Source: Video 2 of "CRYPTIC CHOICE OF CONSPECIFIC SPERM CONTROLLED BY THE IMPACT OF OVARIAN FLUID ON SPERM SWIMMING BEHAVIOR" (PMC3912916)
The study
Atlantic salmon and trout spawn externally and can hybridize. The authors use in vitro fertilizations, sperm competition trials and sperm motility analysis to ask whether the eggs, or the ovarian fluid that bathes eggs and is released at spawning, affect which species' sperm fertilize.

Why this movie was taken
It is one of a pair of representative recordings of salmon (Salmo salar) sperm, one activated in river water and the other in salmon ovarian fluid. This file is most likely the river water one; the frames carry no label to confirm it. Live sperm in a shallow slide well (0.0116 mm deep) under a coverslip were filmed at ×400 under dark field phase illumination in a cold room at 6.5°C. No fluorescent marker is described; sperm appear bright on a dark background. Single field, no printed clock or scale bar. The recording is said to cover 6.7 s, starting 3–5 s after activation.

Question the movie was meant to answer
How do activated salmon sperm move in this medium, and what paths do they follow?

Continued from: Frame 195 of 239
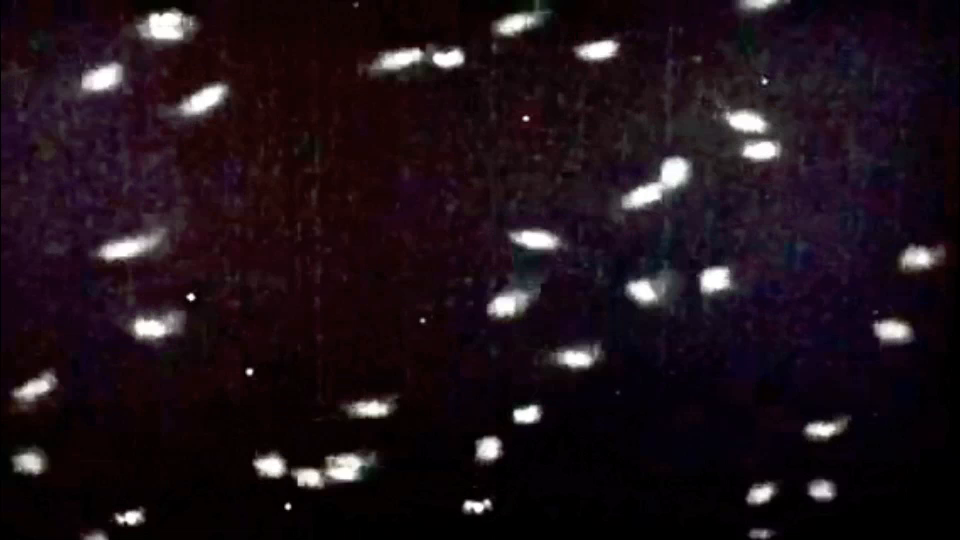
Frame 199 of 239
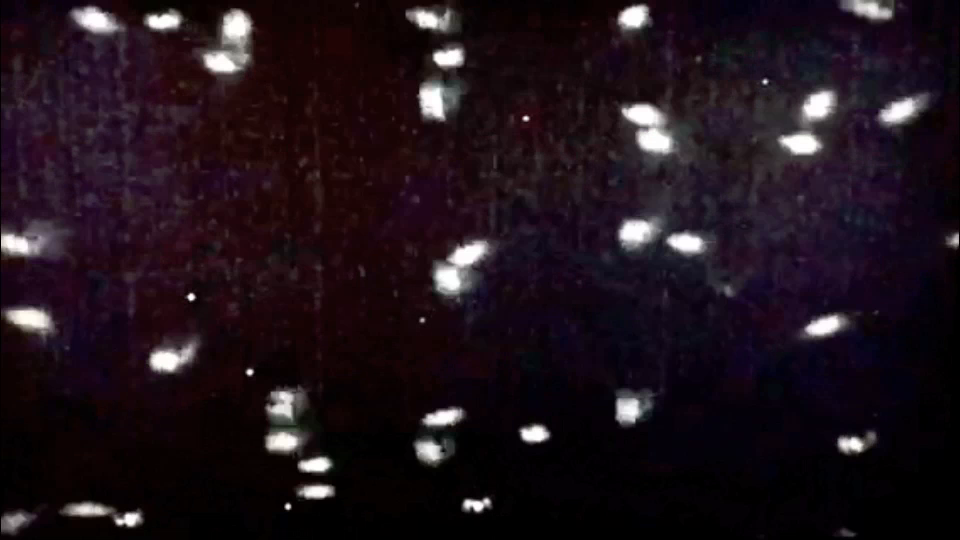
These sperm keep steering independently even when they swim side by side, which weakens the earlier hint of coupling. Over roughly 0.15 s, the right-hand pair splits: one cell bends anticlockwise from rightward to up-right, while its neighbour covers about half the distance and stays near rightward. The other pair remains close as both turn anticlockwise, but the trailing cell swings about 90° and the leader only about 40°, so each flagellum probably keeps its own bias.

In the centre, an anticlockwise cell curving down-left and a clockwise one curving upward converge until their heads touch. Their outcome is not yet visible. At the top centre, a clockwise swimmer slides over the fixed cell and continues downward, leaving it in place, another brief contact without adhesion.

The small, slow sperm continues anticlockwise from downward to down-right. Most central turns still fit laps near 0.8 s, so the ATP-driven beat keeps its rhythm of turning.

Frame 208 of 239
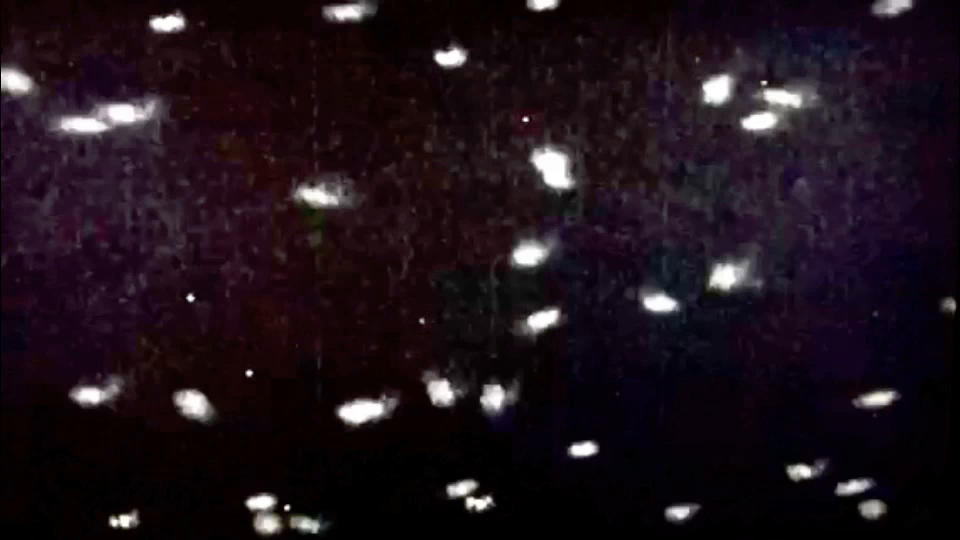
These sperm meet, overlap and leave on their own arcs, so contact does not reset flagellar steering. The central pair left unresolved comes apart at once. Over about 0.34 s, one cell goes anticlockwise from down-left through downward to slightly up-right, while the other loops clockwise from upward through rightward to down-left. The second turns roughly 200°, implying a lap near 0.6 s, against nearer 0.8 s for its partner.

To their right, clockwise and anticlockwise sperm pass closely and each turn about 170°, at similar rates. Handedness therefore does not decide how tightly a cell turns, and each axoneme probably has its own dynein bias.

Above, two anticlockwise cells curve together from up-left to downward and end overlapping. Their loops may simply be in phase, but coupling is not excluded. The small, slow sperm still creeps rightward as a clockwise swimmer crosses it. Nothing here shows a cell running out of ATP and stopping.

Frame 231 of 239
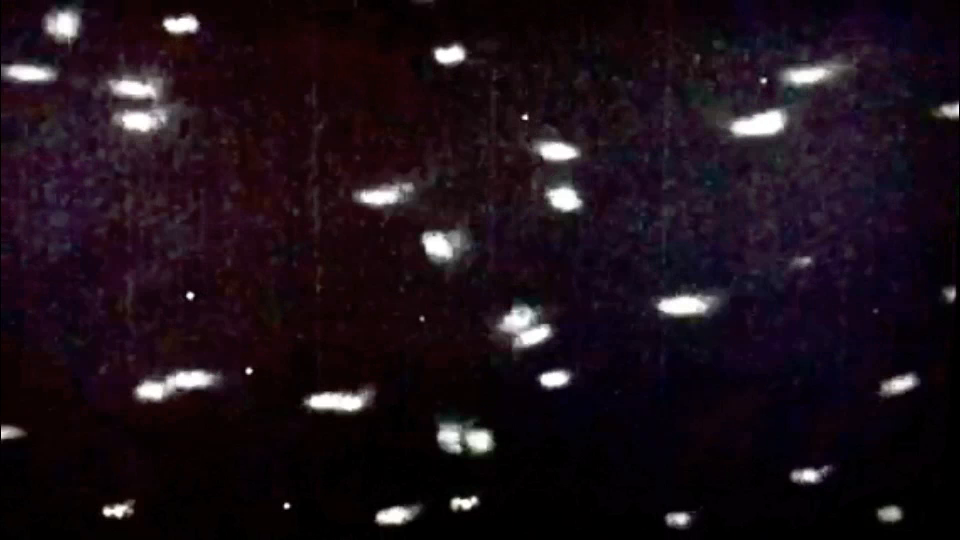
These sperm complete another round of circling, but more slowly than when the clip began, so at roughly 9–11 s after activation the flagellar bias holds better than the propulsion. Over about 0.9 s, the two overlapping anticlockwise cells go rightward, up, left and back down beside their starting point. Their spacing opens and narrows, which fits similar lap times better than physical coupling. Below them, an anticlockwise cell closes its loop too, while its clockwise neighbour laps slightly faster.

To the right, the counter-rotating pair overlap at the bottom and top of their loops, then meet again below, probably sliding past each other. The lower-right clockwise sperm, the same cell followed since the start, now needs nearly 0.9 s for its small circuit and swims about a fifth slower than at first. The small, slow sperm turns from rightward to leftward, only half a lap, and has lost a similar fraction of its speed. A shared decline fits shrinking ATP supply or osmotic damage in dilute water, though neither is visible.

Both bottom-edge cells have crept leftward by about a head length since the start, and a non-swimming cell near the top left has crept rightward by about two, while debris stays put. Opposite directions argue against shared drift; they are probably loosely held.

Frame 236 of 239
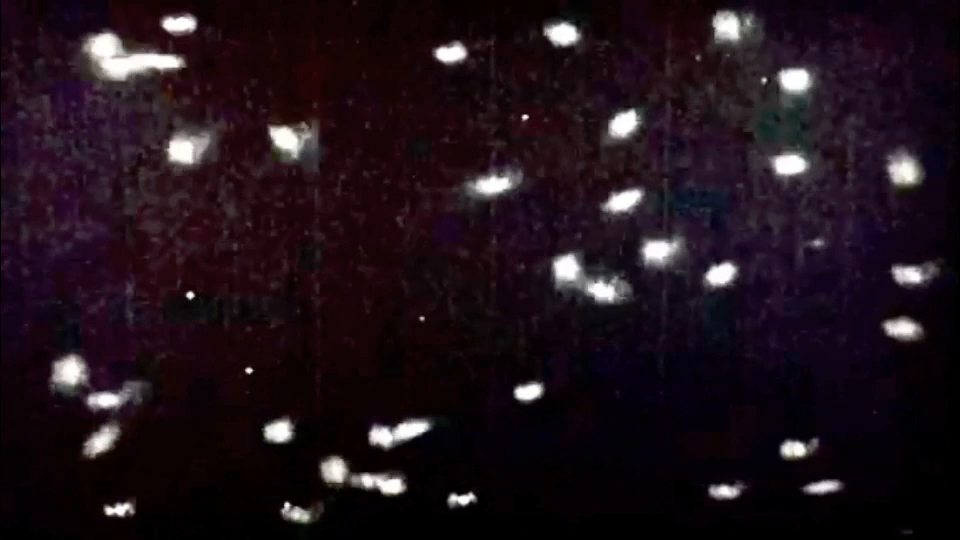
These sperm close the recording still circling, so about 10–12 s after activation ATP still drives the beat and each cell's flagellar bias persists. In roughly 0.19 s, the two anticlockwise cells begin another lap, both bending from rightward to up-right. To their left, a clockwise sperm swings from up-left to rightward, about 100°, fast enough for a lap of around 0.7 s.

Two counter-rotating pairs come apart. The right-hand pair splits, one cell curving clockwise from leftward to upward and the other anticlockwise from rightward to upward. The central pair merges briefly, then one goes upward and one down-right, apparently each keeping its own turning sense. This again supports steering set within each cell, and argues against binding.

The small, slow sperm edges from leftward to down-left at well under half its neighbours' speed. Cells are slower than at the start, but the moving cells followed here have not stopped, so this clip shows motility fading in strength and not when it ends.

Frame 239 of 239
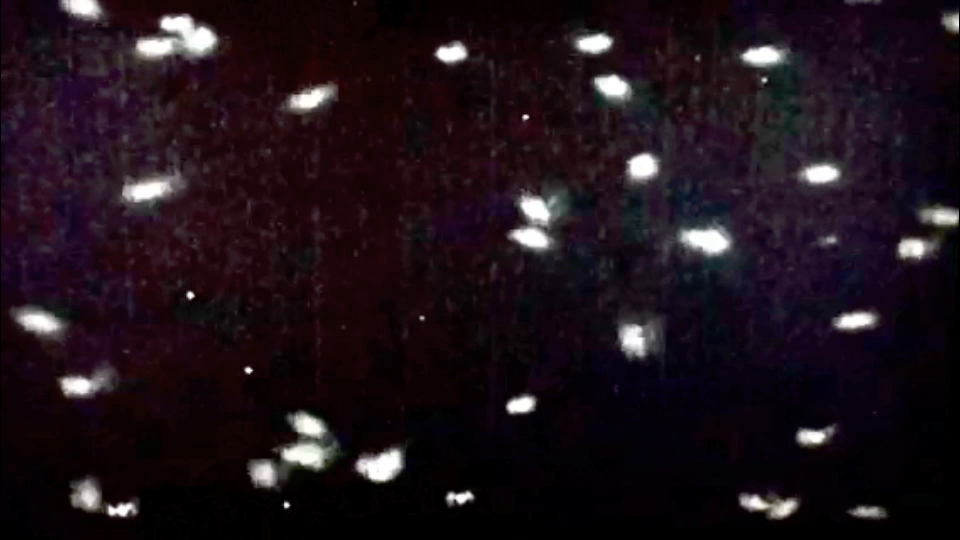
These sperm end the recording still circling, with at least one more of last note's separated pairs now showing each cell's own steering clearly. Over about 0.11 s, the upward member of the central pair bends anticlockwise to nearly leftward, while its former partner bends clockwise from down-right to almost straight down. The two anticlockwise cells above them also turn on, one from upward to up-left and the other from up-right to upward, so the flagella remain biased.

To their right, a clockwise and an anticlockwise sperm run together, and the clip stops before they part; every similar crossing followed to its end has separated. The small, slow sperm drifts down-left at well under half its neighbours' speed, and the top-centre cell stays fixed.

In river water, these sperm are motile but almost all looping at about 10–12 s after activation. In the paired ovarian fluid recording the sperm swim nearly straight, so the looping depends on the medium and is not simply how salmon sperm must swim in this chamber.

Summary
Salmon sperm, activated by dilution into river water, spend a small ATP store on dynein-driven flagellar beating. From about 3–5 s after activation (frame 64, where the swimming begins) to 10–12 s (frame 239), most cells here swam along strongly curved paths, taking the stated 6.7 s to cover these frames. Within the first 0.8 s (frames 64–86) nearly the whole field rearranged and one sperm had already closed a loop. Laps typically took about 0.8 s, some nearer 0.6 s, and both turning senses occurred. Followed cells kept their turning sense, even through close contact. This fits a lasting asymmetric beat within each cell, although neither flagellar waveform nor calcium was visible.

Swimming slowed by roughly a quarter over the clip while turning rate hardly changed, so loops tightened; one sperm followed throughout lost about a fifth of its speed. One small sperm circled at about 40% of its neighbours' speed. The top-centre cell stayed fixed. Both bottom-edge cells crept leftward by about a head length and a top-left cell crept rightward by about two, so these are probably loosely held and not carried by a shared drift.

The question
The movie largely answers the question. In river water, activated salmon sperm swim continuously along strongly curved paths, and nearly all circle with little net progress, while a few sweep wider arcs. Curvature and loop closure are already clear in frames 64–86 and repeat in frames 106–128, 168–190 and 208–231. Frames 231–239 show circling continuing to the end.

The paired ovarian fluid recording shows the contrast. There most sperm run nearly straight, turning about 2–3° per frame against about 17° here, and keeping about 98% of their short paths as net progress against about 75%. They were not faster in that clip. Rainbow trout sperm behave alike: circling with asymmetric flagella in water, straight with symmetric flagella in ovarian fluid [PMC8430650].

True speed cannot be given without a scale, the picture looks stretched sideways, and the thin chamber may favour flat circling. The clip ends before motility does, each medium is represented by one clip, and eggs and trout sperm are absent. It therefore cannot show which species' sperm would fertilize.

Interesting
1. Sperm of both handedness circle in the same field. They could be the same beat seen at opposite walls, or flat-beating cells lying on opposite faces. I am confident both senses occur, but unsure why. Focusing on each wall separately, three-dimensional tracking and a deeper chamber would test this.

2. Loop tightness differs between cells of apparently similar speed (frames 190–195 and 199–208), suggesting variation in steering more than power. My confidence is moderate, because tracks are short. In trout, calcium at 1 mmol/L or higher osmolarity straightens the path, and flagellar calcium stays constant during steady circling [PMC8430650], so dilute water, more than a calcium signal, may set the bend. High-speed flagellar imaging with a calcium indicator, at set calcium and osmolarity, could test this. Tracking by male would show whether it differs between males.

3. Turning rate holds while speed falls, in the population and in the small, slow sperm alike, so steering and propulsion seem partly separable. Falling ATP, osmotic damage or wall drag could cause the loss. I am confident of the slowing, but not of its cause or of why one sperm is slow from the start. Measuring beat frequency and waveform for longer, and supplying ATP to demembranated sperm, would help separate these explanations.

